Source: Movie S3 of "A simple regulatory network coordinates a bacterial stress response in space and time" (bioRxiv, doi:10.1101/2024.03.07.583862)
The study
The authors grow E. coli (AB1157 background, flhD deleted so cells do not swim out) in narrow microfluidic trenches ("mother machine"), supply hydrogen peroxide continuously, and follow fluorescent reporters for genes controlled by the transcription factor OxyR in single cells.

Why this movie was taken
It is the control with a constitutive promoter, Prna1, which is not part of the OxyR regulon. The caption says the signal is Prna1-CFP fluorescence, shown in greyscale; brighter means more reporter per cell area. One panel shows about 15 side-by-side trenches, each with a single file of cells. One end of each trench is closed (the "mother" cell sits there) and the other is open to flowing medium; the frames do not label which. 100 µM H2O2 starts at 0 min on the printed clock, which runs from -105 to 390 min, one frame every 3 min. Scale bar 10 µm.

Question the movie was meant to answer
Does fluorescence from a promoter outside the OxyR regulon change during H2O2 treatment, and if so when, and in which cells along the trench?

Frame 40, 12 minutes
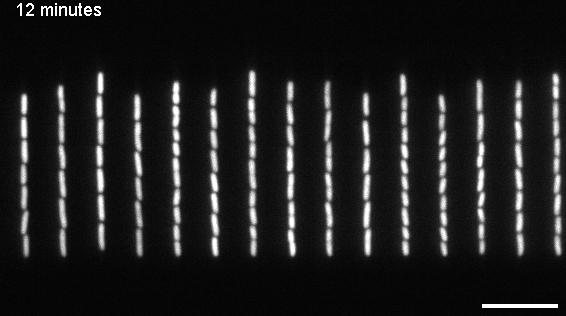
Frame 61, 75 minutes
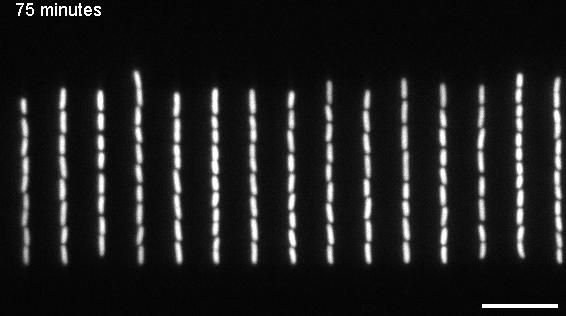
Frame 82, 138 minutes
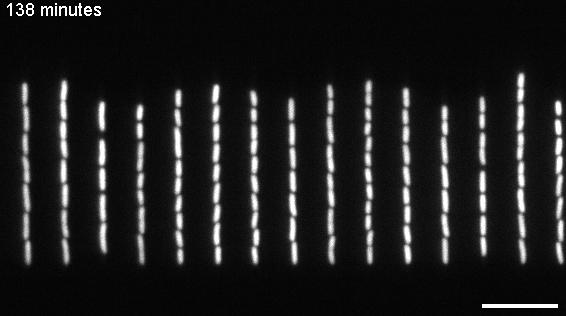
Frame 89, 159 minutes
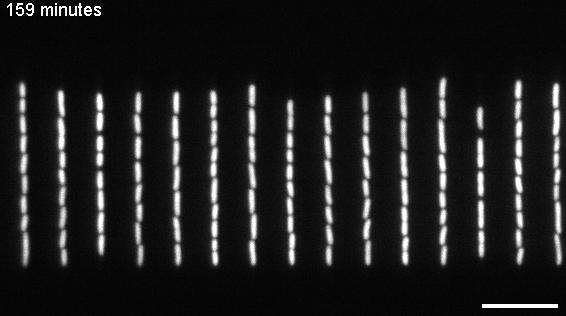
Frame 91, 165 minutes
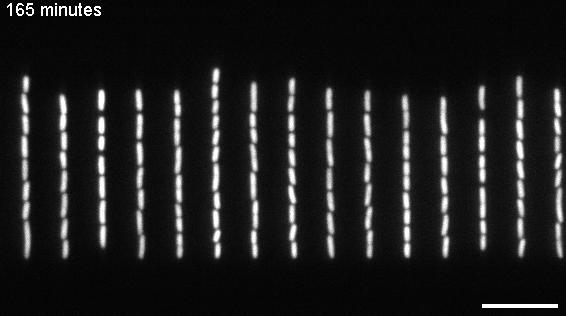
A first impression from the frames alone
Two lineages switch to a straight, spaced arrangement with the mother held off the closed end. Seen: both files start level with the others. The innermost visible pole then sits about one to two micrometres further out than in neighbouring trenches and stays there to the end. Cells in these files are straighter and separated by wider dark gaps, and the third file is also persistently bright. The notes do not explain this. Because the onset falls mid-movie, a fixed fabrication defect is unlikely. Inference: a non-fluorescent object, such as a dead or lysed cell or debris, may occupy the closed end. Alternatively, slightly wider cells may fit the trench like pistons and trap fluid between poles. Lasting width or brightness over many generations would be a heritable state or a continuing mechanical constraint. The timing near peroxide arrival may be coincidence.

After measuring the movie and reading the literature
Some bacterial lineages begin holding themselves apart
In 2 of 15 narrow growth trenches, E. coli files that began normally packed came to line up straighter, with wider dark gaps between cells and the innermost cell about 1.5 micrometres off the closed end, while still growing at normal speed; one of the two began before peroxide was added, and the cause is untested.

Limits first: nothing here images what lies between the cells. Phase contrast, staining, or a fimbria or capsule mutant would be needed to name a cause, and none could be run on these data.

In a mother machine each trench is a file of relatives: what the closed-end mother becomes, the file becomes within a few generations. In this movie 2 of 15 files change their packing. Cells lie straighter, dark gaps open between them, and the mother backs away from the closed end.

The measurement supports this. Trenches 3 and 13 start level with their neighbours, then rise to a steady 1.5-1.6 µm standoff. Late gaps are 11-13 control standard deviations above nine interior trenches, and tilt is less than half; gaps were ordinary beforehand, although trench 13 was already somewhat straight. Trench 3 begins near -40 min, so peroxide did not start it; trench 13 begins near 0 min.

The pattern argues against the simplest explanations. A dead cell at the closed end could hold the mother off but not open gaps far up the file. Gaps are nearly closed beside the mother, widen outward and spread from the closed end. Piston-like cells fit trench 3, which is wider, but not trench 13. Elongation and division are normal. Brightness is saturated and uninformative.

Standoff recurs in 3 of 5 other movies, giving 9 of 68 independent trenches; in seven of these the gaps were judged only by eye. Three S4 cases exist at -144 min. S1's bottom panel is not a repeat: it matches S3 frame for frame. Since every strain carries Prna1-mKate2, S3 is probably the mKate2 channel, not a CFP strain.

My reading, an inference at about 60%, is a persistent surface change that coats a lineage in non-fluorescent material, with fimbrial phase variation (about 30%) and slime or capsule (about 25%) as candidates. Some measurements go against fimbriae: one S2 standoff reaches 2.5 µm, and signs of reversal are weak. One S2 trench keeps its standoff while its gaps shrink, so residual deposit may contribute.

The text passages, Methods, figures 1, 2 and 7 and supplement searches do not report it; figures 3-6 and S1-S4 were not opened. Eight literature searches found fimbrial switching and projecting colanic acid but not this spacing; they reach only open-access titles and abstracts. The two files here hold fewer cells, a possible source of trench-to-trench variation; no effect on the stress response was established.

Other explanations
1) Dead cell, debris or dark cell at the closed end, about 15%. For: gives standoff, and S2 x335 retains standoff as gaps shrink. Against: does not explain gaps and straightness many µm away; gradual rise. Untested without phase contrast.
2) Trench distortion or local device change, about 10%. For: trench 13 was somewhat straighter beforehand. Against: gaps were normal for over 1 h, neighbours unchanged, gaps follow junctions outward. Untested without brightfield.
3) Wider cells as pistons, about 5%. For: trench 3 is wider (z 3.3). Against: trench 13 is not clearly wider (z 1.1) but has the full phenotype.
4) Low friction, freely separating cells, about 5%. Against: a free mother should wander; it moves about 1 px.
5) Display or threshold artefact, under 2%. The same standoff appears in the other colour channel.
6) Peroxide-induced, under 5%. Trench 3 precedes 0 min and the 3 S4 cases exist at -144 min. Of 6 onsets, trench 13, S1 x554 and S2 x182 come at or after 0 min, so some influence of peroxide on frequency is not excluded.

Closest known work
Nearest opened: PMC10935545 (passages read), same group and assay; peroxide gradients and cell death in trenches; retrieved passages do not describe a spaced state. PMC8117528 (passages read): E. coli mutants with long anchored colanic acid polymers projecting from the cell; a plausible material, but suspended cultures and stable mutants. What is left as new is only the observation: files of growing cells acquiring gaps and standoff mid-experiment. PMC11005336 (passages read): fimbriae-mediated protection against T6SS in K-12; notes exopolysaccharide can separate cells; no trench spacing in the passages. Abstracts only: PMC9993118 and PMC3911127 (reversible fimS inversion); PMC10212085 (bimodal curli; curli less likely here because AB1157 carries an rpoS amber mutation, a check, inference); PMC5938360 (E. coli shape in mother-machine channels).

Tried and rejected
Brightness as a marker (saturated, shared with trench 12). Width as cause (trench 13 z 1.1, though trench 3 z 3.3). Slow growth as cause (elongation normal). A common 1.5 µm plateau: holds for the two trenches here, fails in S2 (up to 2.5 µm), so dropped as a general claim. Higher PhemH signal in the switched mothers: 60 and 68 vs 50-58 in trenches 4-12, but n = 2 and unswitched trench 2 has 69, so not claimed. Automated standoff in S5/S6 failed on dim mothers. Spikes at the peroxide pulse in S1 and S4 are threshold failures and were ignored.

